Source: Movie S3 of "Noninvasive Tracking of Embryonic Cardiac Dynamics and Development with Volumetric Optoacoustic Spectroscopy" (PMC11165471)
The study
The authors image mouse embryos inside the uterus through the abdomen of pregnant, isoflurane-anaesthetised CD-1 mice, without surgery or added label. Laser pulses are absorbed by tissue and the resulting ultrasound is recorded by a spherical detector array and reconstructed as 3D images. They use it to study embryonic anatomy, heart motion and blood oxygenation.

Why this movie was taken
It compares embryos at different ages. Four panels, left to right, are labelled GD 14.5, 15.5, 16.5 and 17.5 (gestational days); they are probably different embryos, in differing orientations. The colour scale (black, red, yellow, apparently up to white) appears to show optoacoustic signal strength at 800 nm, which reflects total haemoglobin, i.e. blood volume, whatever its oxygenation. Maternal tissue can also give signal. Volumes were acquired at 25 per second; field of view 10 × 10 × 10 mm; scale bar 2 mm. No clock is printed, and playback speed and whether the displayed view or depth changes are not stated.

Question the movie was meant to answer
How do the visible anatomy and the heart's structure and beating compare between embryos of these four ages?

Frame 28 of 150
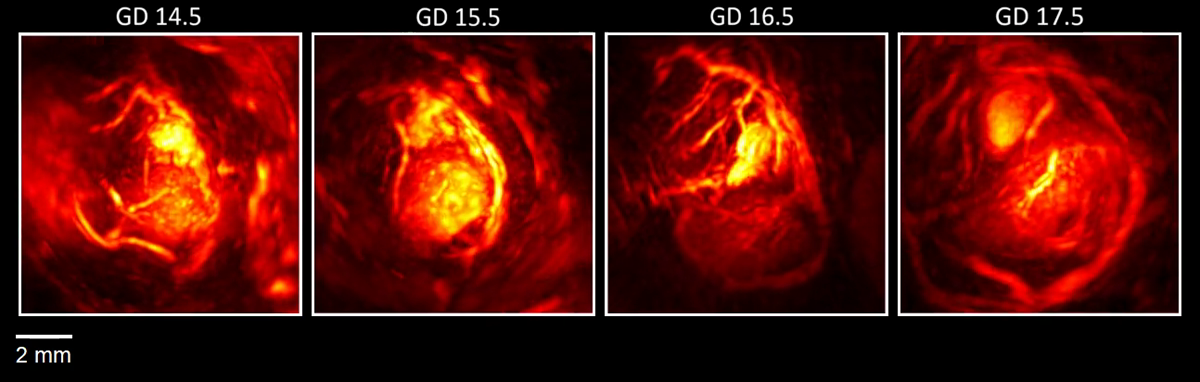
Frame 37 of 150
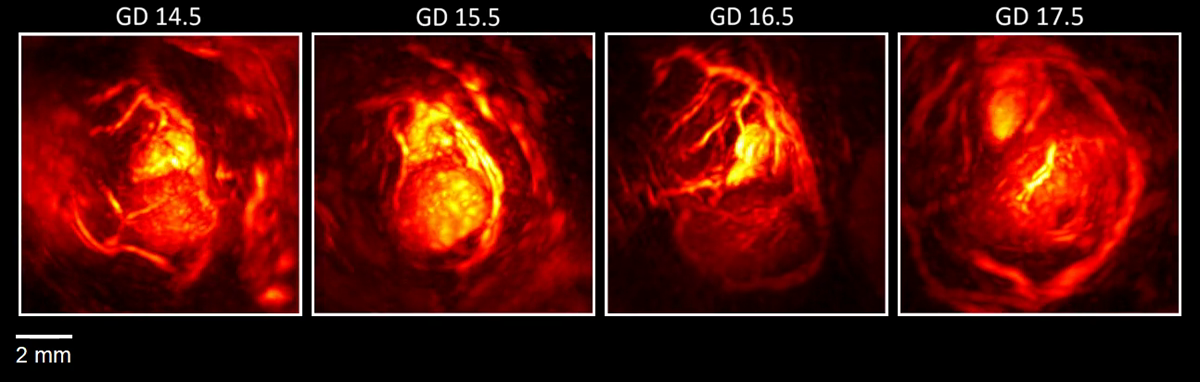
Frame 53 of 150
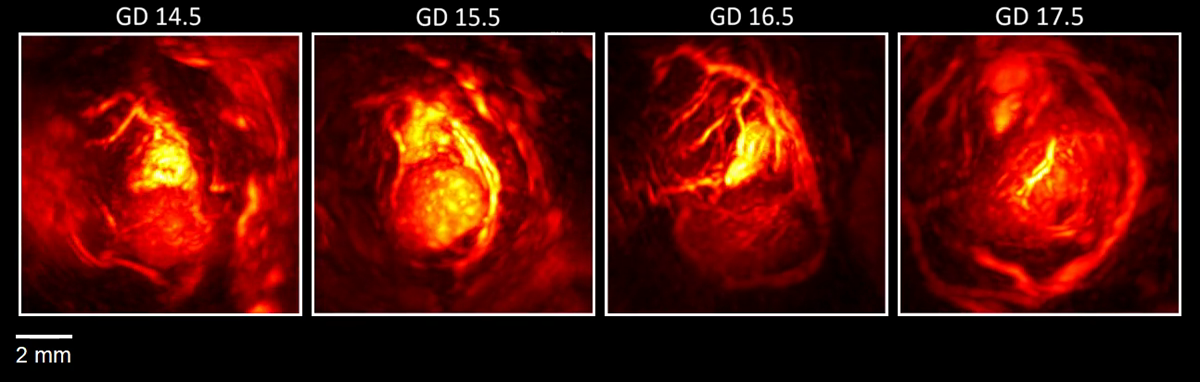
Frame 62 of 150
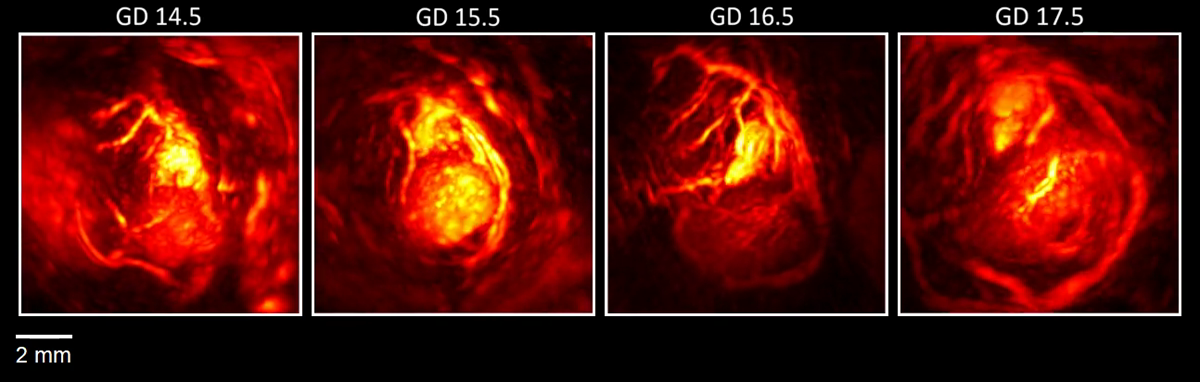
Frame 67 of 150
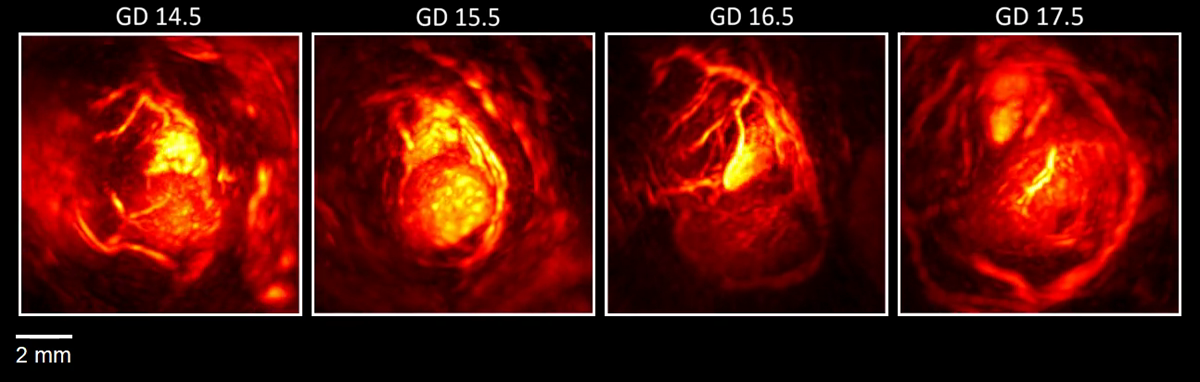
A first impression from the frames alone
A persistent dark cleft divides the pool, and the lobe toward the branching vessels empties far more than the other. Seen: a narrow dark slit recurs in the lower part of the pool in many close-ups (22, 43, 47, 60, 62, 111) and is clearest as a notch between two lobes at 137 and 150. In the compact phase (26, 64, 81, 116, 128) the lobe toward the branching vessels almost vanishes, while the other lobe keeps much of its signal. Known: the ventricles are normally septated by this age. Inference: the cleft may be the interventricular septum, or the groove between two chambers, so right and left ventricles might be separable. My summary said septa and left/right chambers could not be told apart, so this partly weakens that statement. Unequal emptying could be real, or one lobe could overlap great vessels or an atrium in projection.

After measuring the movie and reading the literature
Mouse fetal heart's 'second lobe' beats mostly like atrium
In one mouse embryo's heart seen through the mother's belly, one lobe of blood empties like a ventricle while most of the lobe beside it moves with the atrium, so their unequal emptying does not show that left and right ventricles differ, and the dark slit between them cannot be named for certain.

The first reader saw a dark slit in the GD 14.5 heart, with the lobe nearer the branching vessels emptying far more than the other, and suggested the wall between the ventricles or a groove between two chambers.

What could not be tested comes first. The movie is one projection of one embryo, so whether the slit is a wall through depth, and what volume each chamber ejects, are untested.

The unequal emptying is there. After registration on vessels outside the heart, the left lobe loses 36-51% of its displayed signal in 9 of 9 beats while the right lobe barely changes (mean 2%). The slit is there in 118 of 150 frames, but it is not persistent: it nearly closes around the upper-pool drop in 8 of 8 events (contrast 0.02-0.11) and is deep five to eight frames later in 8 of 8 (0.29-0.42).

Timing explains the inequality. Most of the right lobe falls with the upper pool in 8 of 8 events, clearly in 7, and correlates better with it than with the left lobe in 7 of 8 beats. The left lobe half-empties 7-9 frames after the upper-pool drop in 8 of 8, the order of atrium then ventricle. So the comparison is mainly of ventricle with atrium (about 80%), not of two ventricles.

What the slit is remains open. I favour the atrioventricular boundary, bridged by inflow (about 50%). Against this, a narrow strip just beyond the slit moves with the left lobe in 8 of 9 beats, as a narrow second ventricle would, which keeps a septum at about 30%. In Movie 5 (one embryo, GD 16.5, chambers named by me from position and phase) the gap between the ventricles is also shallowest at atrial contraction, so that direction of change does not decide. The difference is of degree: that gap never fell below 0.15 in 200 frames and is deepest in systole, while the GD 14.5 slit nearly closes and is only 0.11-0.26 at peak emptying. Two lobes that beat together there show swings of 52% and 23%, so unequal display is weak evidence of unequal output.

The paper labels left atrium above left ventricle at GD 14.5 (Figure 2E) and shows the alternation at GD 16.5 (Figures 3, 4 and S2). Figures 1C and S1 show GD 14.5 as stills. No chamber curve exists for GD 14.5 and the slit is not mentioned. Nearest outside work is ultrasound at 14.5 days (PMC3951091). The finding is mostly ordinary cardiac alternation; in this panel left and right ventricles are still not separable with confidence.

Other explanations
1. Interventricular septum with a narrow second ventricle at x = 150-157, next to and partly under atrium (about 30%). For: that strip falls with the left lobe in 8 of 9 beats and rises at the atrial drop in 7 of 8. Against: it loses only 5-28% against 32-50% for the left lobe by the same measure; the cleft nearly closes in 8 of 8 events; it is not deepest at peak emptying (0.11-0.26 in 8 of 8), unlike Movie 5. The strip may equally be the inflow column. 2. Fold, trabecula or other groove within one chamber, or a great vessel crossing (about 15%): not tested. 3. Streak, shadow or motion artefact (about 5%). Against: fixed position during large drift and locked to the beat in 8 of 8 events. 4. Two ventricles that truly empty unequally: not shown. In Movie 5 two lobes I take as ventricles move together (r = 0.80) yet show displayed swings of 52% and 23%, so unequal display is weak evidence of unequal output.

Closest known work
PMC11165471 (source, opened): same atrium-ventricle alternation, plotted at GD 16.5; LA and LV labelled at GD 14.5. What is left as new is only chamber timing at GD 14.5 in one embryo and the beat-locked cleft. PMC3951091 (opened at passages): isoflurane ultrasound at 12.5, 14.5 and 17.5 days; separate mitral and tricuspid orifices identified by 14.5, inflow dominated by atrial contraction, fractional shortening of both ventricles about 30-40% with some difference favouring the left; ultrasound, not blood absorption. PMC5709407 (opened at passages): vector-flow ultrasound with a late-diastole pulse possibly due to atrial contraction; no optoacoustic chambers. PMC6804938 (abstract only): optoacoustic placenta and fetus.

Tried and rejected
Slow atrioventricular conduction at GD 14.5: lag 7-9 frames against about 4.1 at GD 16.5, but both are about half the beat. My earlier statements that the slit 'disappears exactly' at atrial contraction and that Movie 5 does the reverse were too strong and are withdrawn: two frames only fall below 0.05, and Movie 5's gap is also shallowest then. A first box for the Movie 5 septum was misplaced and gave meaningless values (-0.92 to 0.38); replaced by a perpendicular profile. The other three panels of the main movie were not tested for a cleft. The bright spot starts one frame before the upper-pool drop. The frame 134 event falls in a period of fast motion, where all boxes but liver fell.

